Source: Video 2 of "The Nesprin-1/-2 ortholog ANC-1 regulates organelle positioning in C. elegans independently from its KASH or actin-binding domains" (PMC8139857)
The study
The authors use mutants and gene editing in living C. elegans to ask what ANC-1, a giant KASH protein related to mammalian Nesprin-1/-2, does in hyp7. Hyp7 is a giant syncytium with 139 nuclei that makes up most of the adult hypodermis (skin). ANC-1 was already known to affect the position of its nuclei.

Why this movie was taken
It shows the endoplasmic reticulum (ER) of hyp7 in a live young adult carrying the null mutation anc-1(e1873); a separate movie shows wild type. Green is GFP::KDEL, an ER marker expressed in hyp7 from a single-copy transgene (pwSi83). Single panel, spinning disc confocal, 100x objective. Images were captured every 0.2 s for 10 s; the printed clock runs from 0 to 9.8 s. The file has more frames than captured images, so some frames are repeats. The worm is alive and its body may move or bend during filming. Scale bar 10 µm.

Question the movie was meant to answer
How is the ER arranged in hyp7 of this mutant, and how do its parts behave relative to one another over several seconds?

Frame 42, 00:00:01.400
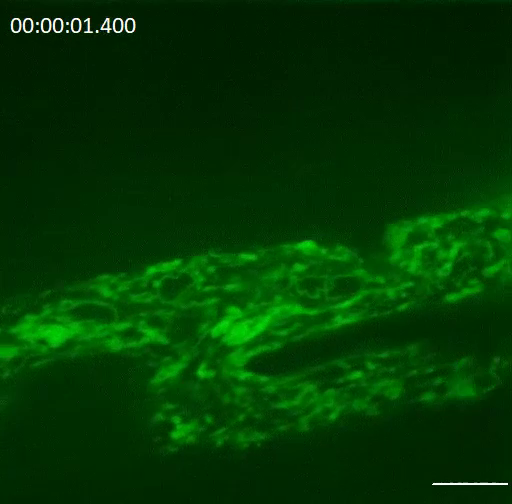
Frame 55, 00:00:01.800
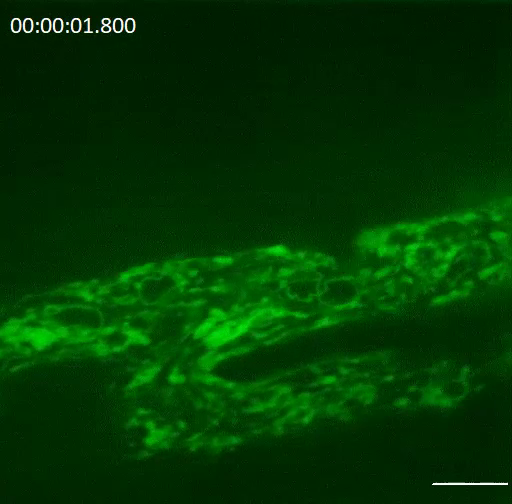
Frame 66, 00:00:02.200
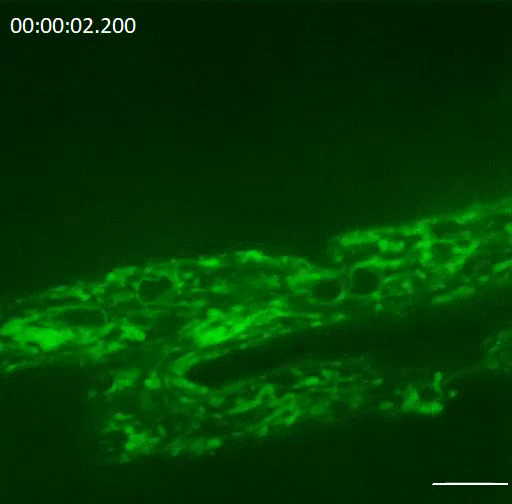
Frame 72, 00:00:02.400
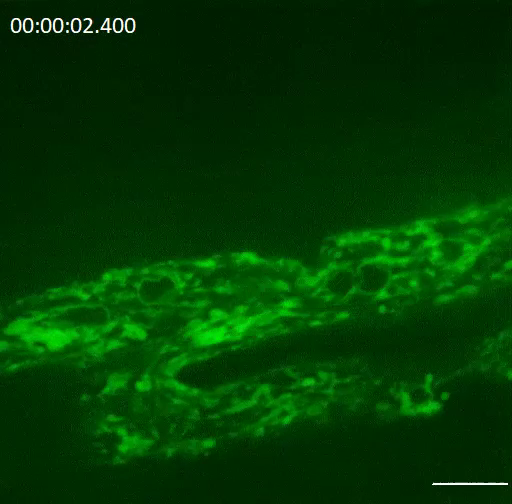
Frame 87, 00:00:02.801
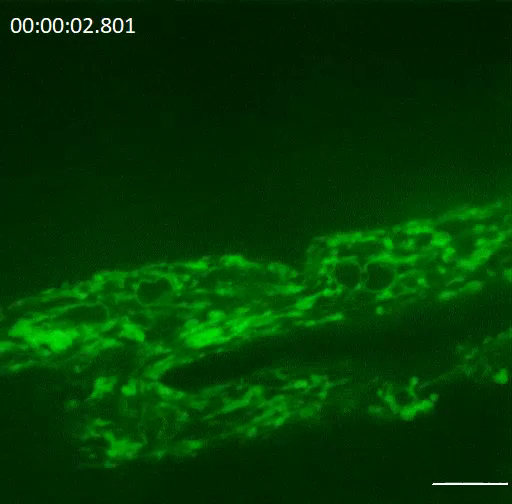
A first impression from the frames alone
Nuclei reverse as a narrowing of the syncytium reaches them, and end up on its other side. Frames: a step-like notch in the outer edge travels with the edge patch. Before about 1.6 s the touching pair lies ahead of it. Around 1.8 s the notch draws level with the pair, the pair reverses, and by 2.4-2.8 s both nuclei lie on the other side, under the edge patch. The nuclei stay together throughout. Inference: a moving constriction between cuticle and wedge may squeeze loose cytoplasm backward through a narrow neck, as in peristaltic return flow in a closed, nearly incompressible syncytium. This gives the counterflow a specific place and trigger, beyond the general lag expected from poor anchorage. The notes describe the slip but do not link its onset to the notch. A rolling body or an out-of-focus fold could look similar.

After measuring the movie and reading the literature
Loose skin contents slip past a body-fixed notch
In one worm lacking ANC-1, the loose contents of the skin syncytium slid past the moving body wall, carrying two touching nuclei one way and then back past a notch in the tissue edge, but the slide was tissue-wide and the notch was not shown to cause it.

Tests the idea needs but lacks come first. Whether the notch is a real narrowing needs 3D images with a cuticle marker; whether nuclei generally reverse at notches needs more worms; whether the neck peak is more than the nuclei themselves needs the flow profile without nuclear templates, which was not run. One test came out against the idea: the neck was the fastest place in only 5 of 18 intervals.

The event itself is real: 1 touching pair in 1 worm. The right nucleus moves left to x = 335 px at 1.6 s and returns to 380 by 3.4 s, about 6 µm, while the notch sweeps left over it. It crosses at about 1.9-2.0 s and its neighbour at about 2.3 s, and they stay together. When the body reverses, at 4.6-5.2 s, the pair recrosses.

Two parts of the first account need changing. The notch is not a travelling constriction: it moves -102 px between 1.4 and 3.4 s, as does lower-strip ER (-105 px), so it belongs to the body. ER inside the edge patch does not follow it. And the reversal is tissue-wide: the upper-strip interior stalls or reverses over 1.6-2.2 s, more than 100 px to each side, while rim and lower strip continue left. Slip was already growing at 1.4 s. A trigger at the notch is not supported, though tissue at and beyond it turned 0.2-0.6 s before tissue ahead of it.

A local speed-up is possible but weak. At 1.8-2.0 s slip is about 20 px per image (13 µm/s) in the neck, 16 to its right and 9-11 to its left, close on the right to what the thickness ratio would give. But at 1.6 s and at 2.8-3.2 s the right side is as fast or faster with the neck just as narrow, the left side never fits, and in the second, blurred crossing the peak sits in a different bin.

Wild type and unc-84 movies, one each, move almost affinely under the same analysis (residuals 1.6 and 2.0 against 12.8 px per image), so the slip is not a tracking error. None of 4 other movies has a comparable notch, and two anc-1 movies barely move.

The paper states that ER and nuclei move in bulk flow as anc-1 worms bend and plots ER displacement in Fig 4. New here is only the flow map, the body-fixed notch and the two-way crossing. Later work could not be read. This is known bulk slip; bending as its driver and the notch's influence are inferred.

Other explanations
1. The notch triggers the reversal (first reader's claim), about 10%. For: ER at and right of the notch turns 0.2-0.6 s before ER 75-130 px to its left. Against: ER up to 100 px on the far side turns in the same interval; slip was growing at 1.4 s; the notch was visible from about 0.6 s without reversal; the turn coincides with a peak in lower-strip speed (-14 px/image at 1.6 s).
2. The neck peak is a focal-plane or rolling effect, or reflects the nuclei themselves (the peak interval is when they occupy the neck bin), about 50% for the peak only. For: nuclei change apparent shape 1.6-2.6 s, template correlations are lowest there (0.73-0.79), and the peak ends once they have passed. Against: features are followed continuously. It cannot explain the tissue-wide slip.
3. Artefact of repeated frames, drift or compression: under 3%; stage drift cannot give opposite motions in one image.
4. Active motor-driven nuclear movement: under 3%; about 8 µm/s in the lab frame, shared by surrounding ER (speed argument from general knowledge).

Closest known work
Nearest: PMC8139857 (source, opened): same bulk flow of ER with nuclei as the worm bends. Left as new: a spatial flow map of one movie (rim and lower strip against interior), the notch being body-fixed, and one pair crossing it both ways.
PMC8139855 (eLife Insight, opened): anc-1 organelles unanchored; no flow or neck.
PMC13224763 (2026 review, passages opened): ANC-1 affects cytoplasmic biophysical properties; P-cell nuclei through constrictions move actively, unlike here.
PMC12422203 (Ding 2025): tried, not in the open collection, not read; it could contain closer work.
PMC10645513 (passages opened): model of cortex-driven flow moving nuclei in the Drosophila embryo; no body bending or fixed indentation.
Other search results: titles and openings only.

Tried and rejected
Neck as the steady place of fastest slip: rejected, 5 of 18 intervals. Notch as trigger: not supported. First thickness measurement failed on background and was discarded; the second is noisy, with minima of 35-37 px before 1.6 s that are contour errors. The 'post notch front' template jumped between features; notch positions are by eye. Notch-corner tracking after 5.2 s lost correlation (0.39). Nuclear flattening by the neck dropped: focus may explain it. Not run, call budget nearly spent: repeating the slip profile with nuclear templates excluded. Not possible from this file: 3D thickness, a cuticle reference, more worms.

